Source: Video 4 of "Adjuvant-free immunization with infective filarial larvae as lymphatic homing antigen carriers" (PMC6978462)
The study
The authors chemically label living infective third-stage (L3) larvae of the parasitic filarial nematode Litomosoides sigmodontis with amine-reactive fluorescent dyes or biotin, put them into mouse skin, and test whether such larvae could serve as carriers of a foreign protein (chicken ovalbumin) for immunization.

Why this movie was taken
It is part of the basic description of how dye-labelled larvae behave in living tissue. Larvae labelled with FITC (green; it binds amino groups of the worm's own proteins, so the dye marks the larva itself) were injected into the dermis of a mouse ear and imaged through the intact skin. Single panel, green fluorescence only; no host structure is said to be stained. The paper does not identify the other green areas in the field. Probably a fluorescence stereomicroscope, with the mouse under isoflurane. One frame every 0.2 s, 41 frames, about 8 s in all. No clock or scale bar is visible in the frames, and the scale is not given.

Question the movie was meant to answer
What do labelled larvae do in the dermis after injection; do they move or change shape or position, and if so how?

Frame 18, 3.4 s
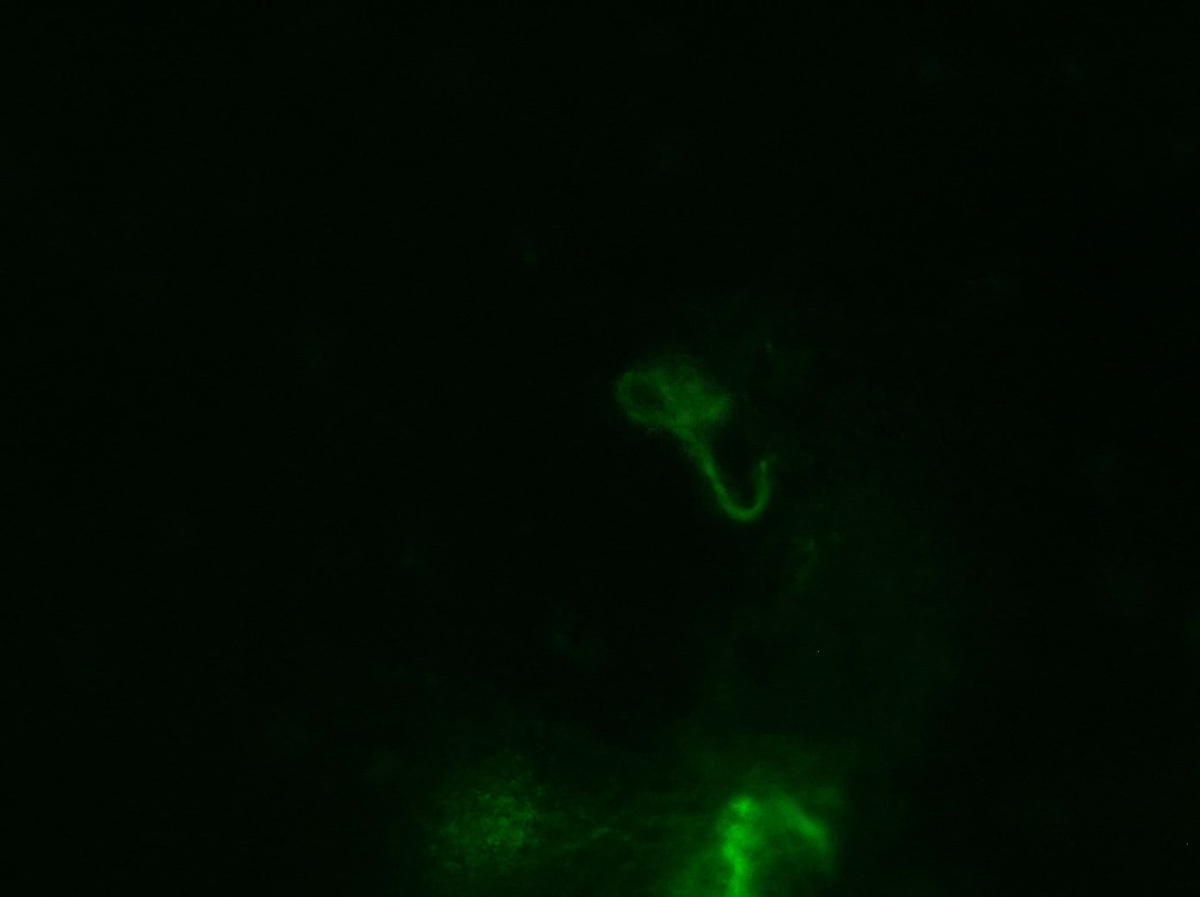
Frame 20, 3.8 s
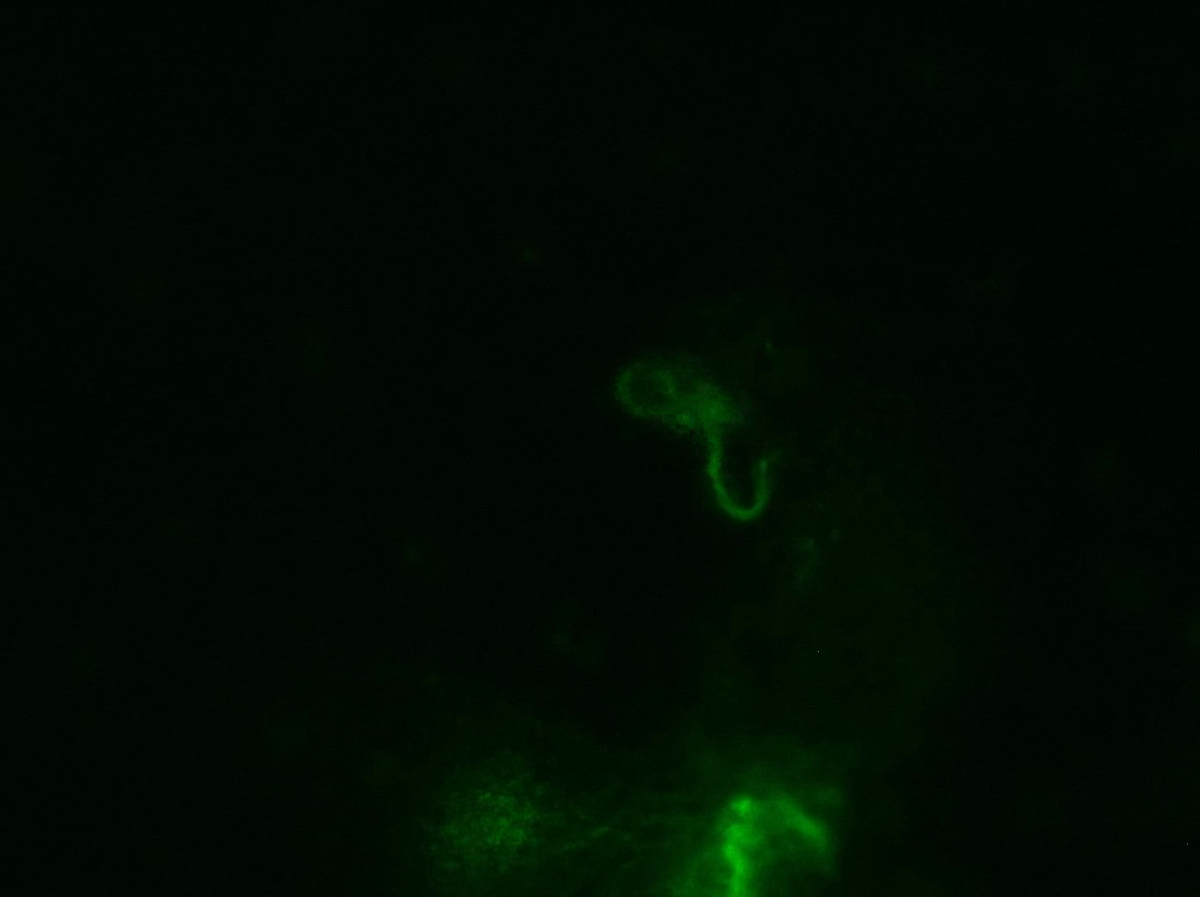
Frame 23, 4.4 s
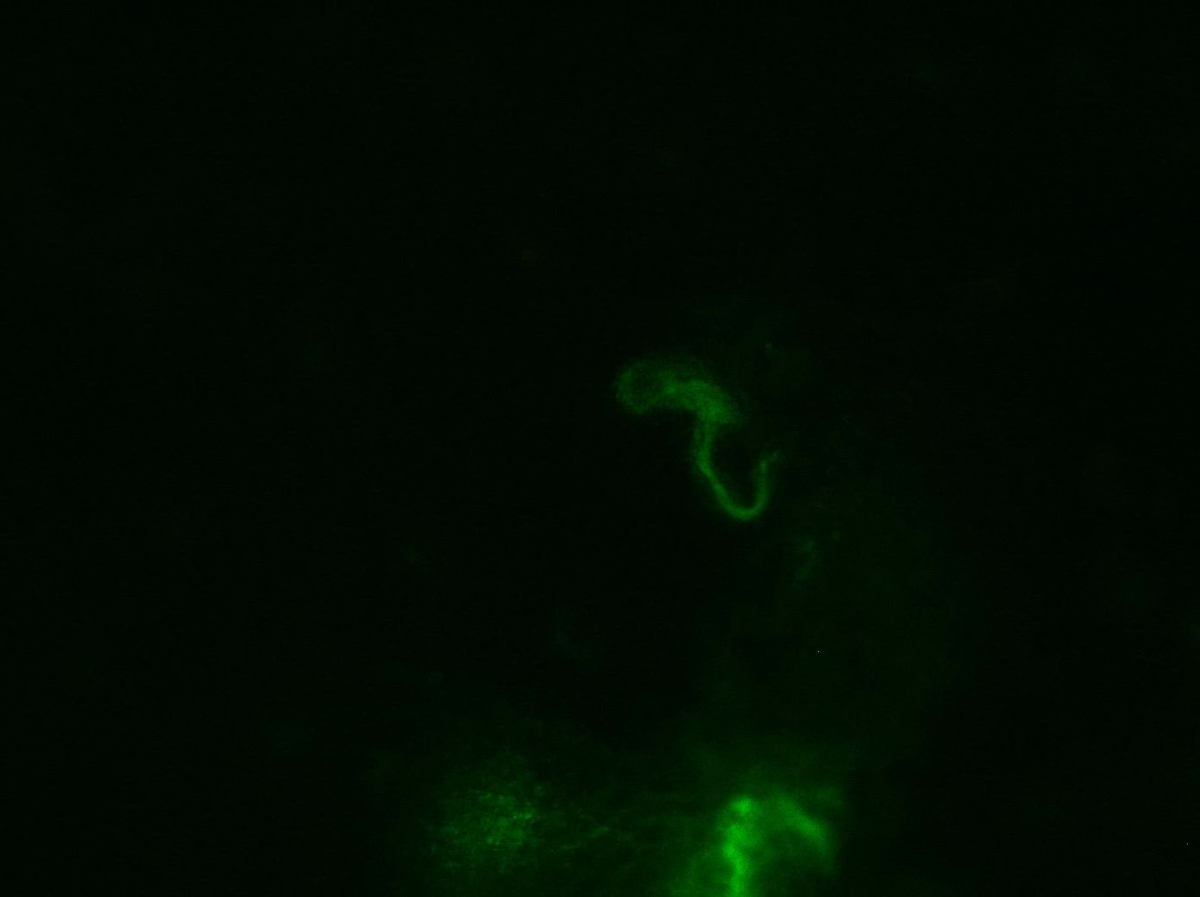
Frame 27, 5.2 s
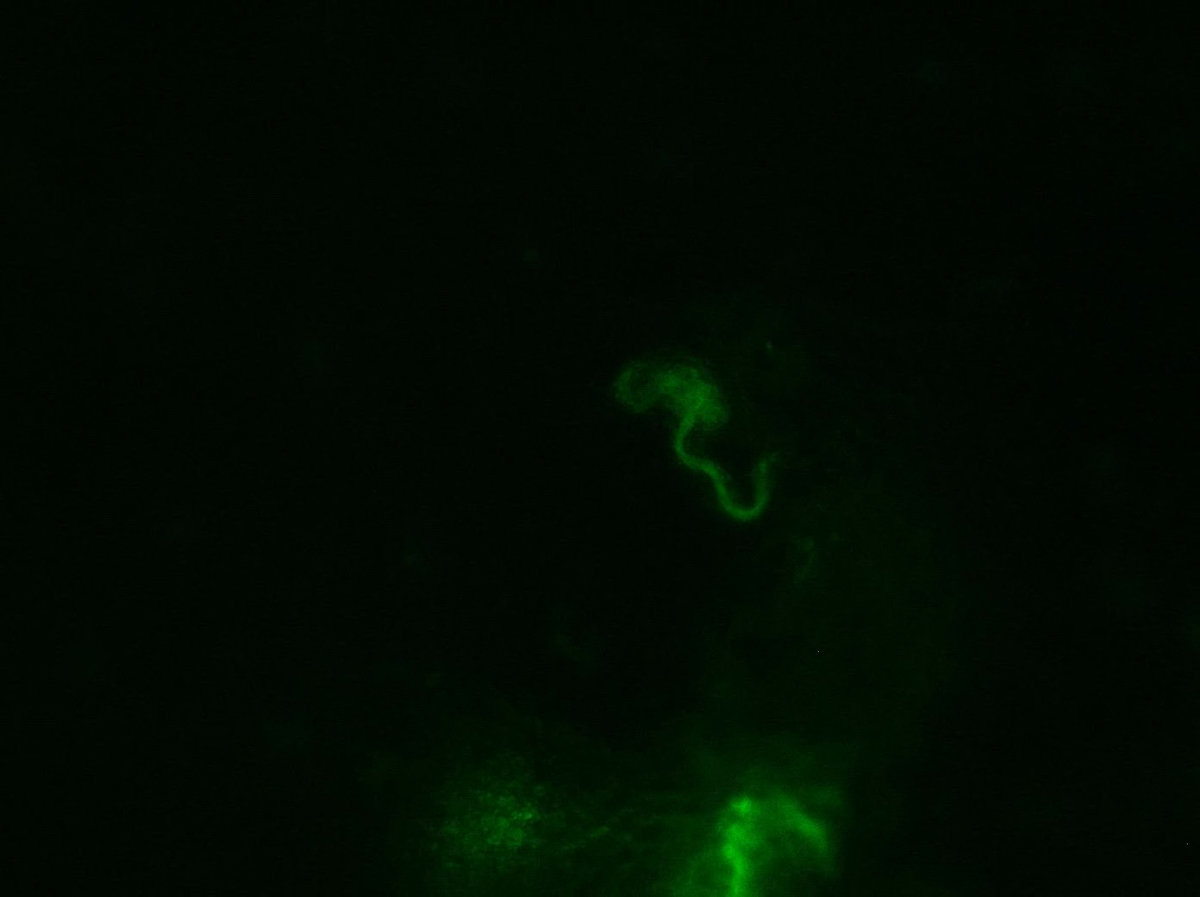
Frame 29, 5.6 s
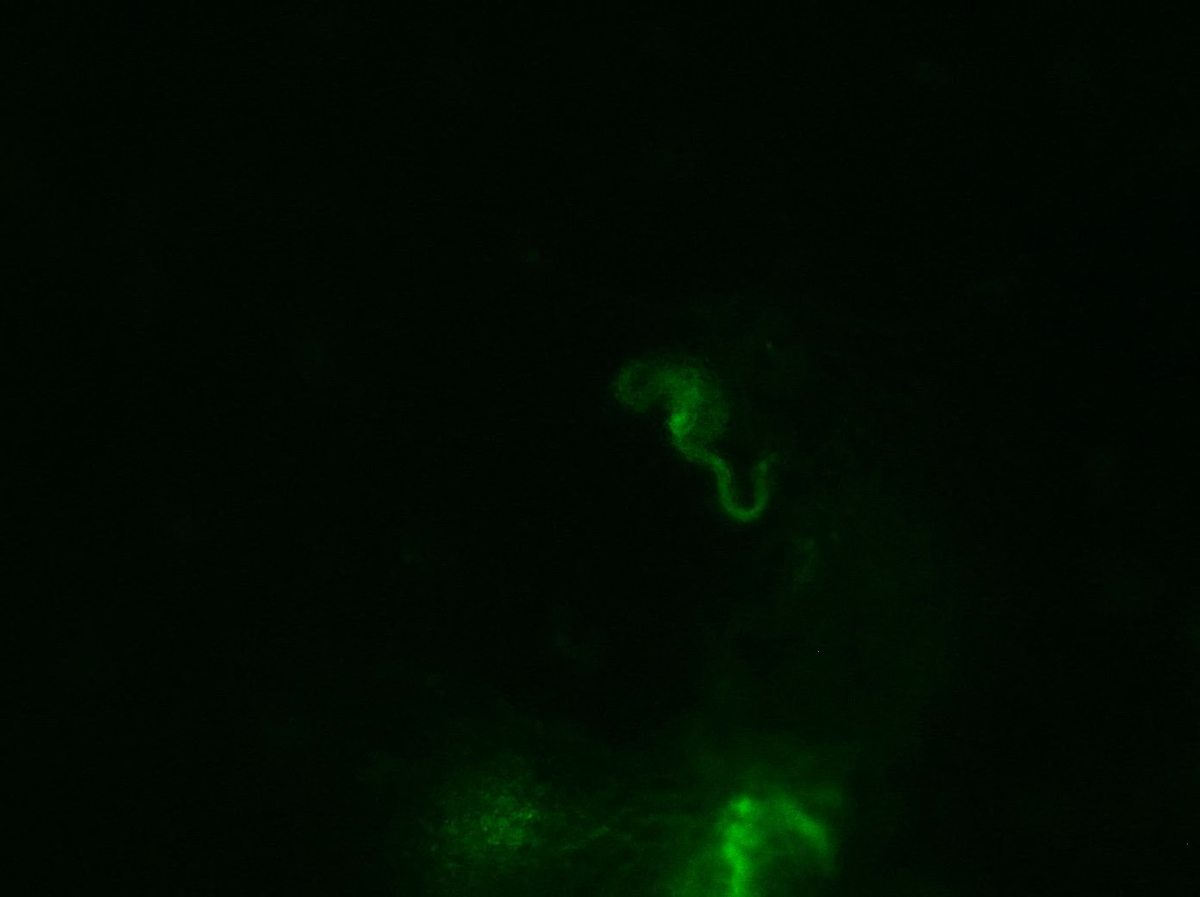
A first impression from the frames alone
A travelling bend seems to bud off from the held hook curve. Seen: near 3.8 s the slender stretch extends the hook's own concave curve. Over 4.0-4.4 s the upper part of that curve becomes a separate kink while the hook's near limb straightens. By 5.2 s an opposite bend separates the two, and the upper bend moves on to the coil by 5.4-5.6 s. Traced from the hook tip, the hook and the moving bend curve to the same side of the body. The held hook may therefore act as a source that sheds same-side bends, rather than as an inactive end. Known: nematode undulation normally passes both dorsal and ventral bends along the body. Inference: a clamped or tonically contracted end may seed each new bend. The kink may instead arise independently in the adjoining segment.

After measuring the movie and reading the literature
Worm's moving bend starts beyond its held hook
In the one larva filmed, and the one time it could be followed from its start, a bend that seems to peel off the worm's held, hooked end first shows up as a separate bend a little further along the body.

A fluorescent larva lies in mouse ear skin with one end held as a hook and the rest coiling and uncoiling. The first reader thought the hook sheds a travelling bend between 3.6 and 5.6 s. Only one such onset, in one larva, can be followed, so everything here is 1 of 1. No other movie opened could test it: 0 of 5 were usable.

The travelling bend is real. A kink forms in the slender stretch and moves to the coil, and a bend to the other side follows. The field does not drift and no frames repeat.

The shedding is not supported. The first reader set the test: plot curvature along the body and see whether one band splits or a separate peak appears. I traced every frame. The bend appears as its own peak 57-60 px past the hook apex in frames 18-19, with low curvature between. It comes closest at frame 20, where a bridge of about 12 degrees makes the hook look extended, then moves away about 17 px in 0.8 s. A second tracing method gave the same order, and synthetic worms showed that the method can tell a bud from a local bend.

Some measurements speak against me. With smoothing as wide as the worm, the gap in frames 18-19 vanishes. The hook is not rigid: it lost about 6 degrees during the event and varied between 140 and 161 degrees over the movie. A small contribution from the hook therefore remains possible. On the other side, when the hook did extend at frames 29-32, no bend left it.

What is seen is a bend that is separate first and nearest later. What causes it is untested. Ordinary undulation of the freer part of the body is the likeliest account. The bend may have come in from the coil, and passive bending as the coil swung over may explain the bridge. The opposite bend that follows does not clearly travel, so I do not claim a repeating wave. A sister study reports that most larvae injected in the ear stay in the injection pocket, which may explain a worm writhing in place; that link is inference.

The source paper uses the movie only to show larvae moving in the dermis. In C. elegans, bends can arise beyond a paralysed region, so a bend starting beyond a still part is of a known kind.

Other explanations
Rivals 2-4 concern the cause of the bend and overlap with the best explanation.
1. Budding from the hook, so the hook is a source of bends: about 12%. For: same side, bridge at frame 20, hook turning down 6 degrees. Against: separate peak in frames 18-19 and the wrong order of events; at frames 29-32 the hook did extend (158-161 degrees, positive shoulder) yet shed no travelling bend.
2. The bend came in from the coil, neared the hook and went back: about 35%. For: positive peak at 134, 115 and 111 px in frames 17, 18 and 20, 106-108 to 94 px with the other tracer, and the coil end swings across in frames 17-20. Against: tracing at the coil edge is unsafe; the inward move in the jittered traces is only 3 px.
3. Passive bending of a clamped stretch as the coil swings over, adding to the frame 20 bridge: about 40% as a contribution. For: near-limb turning rises and falls (0, 6, 12, 6, 0 degrees) with the swing. Against: the kink sharpens as it travels, which suggests active bending (inference).
4. Hook posture sets the side of the bend by stretch sensing, without budding: about 10%. For: same side. Against: the next bend is on the opposite side while the hook stays bent the same way.
5. Projection or tracing artefact: about 12%. For: 2D view, blur, dependence on smoothing. Against: two tracers agree.

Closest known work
PMC6603047 (opened, keyword passages) is nearest in setting: the same species labelled in mouse ear dermis; about 80-100% of larvae stay in the injection pocket, larvae in a gel void cannot propel themselves directionally, and 'sinusoidal bending movement' is mentioned. Differs: no bend-origin or curvature map in the passages read.
PMC5780042 (opened, keyword passages) is nearest in idea: in C. elegans with the front paralysed, the rear keeps bending, so bends can start beyond a still region. Differs: species, and experimental paralysis. It also summarises Wen et al. 2012 (not opened): holding the mid-body makes the rear bend to the same side, like rival 4.
PMC12350745 (not opened, abstract start only): Strongyloides pushing, puncturing and crawling on skin; a different question.
Left as new: only a curvature record of one such onset in a filarial larva in living skin.

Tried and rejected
Drift and repeated frames as causes: rejected. Sliding of the worm round a fixed track: not supported by body-fixed intensity marks. A second bud at frames 29-32: a positive shoulder (0.018-0.022 /px, trough 0.013-0.018 /px) joins the hook, but fades by frame 33 without travelling. My earlier wording that the hook hardly changes and that bends of both sides travel to the coil is withdrawn after a check: the hook varies by about 21 degrees over the movie and the opposite bend shows no steady outward move.

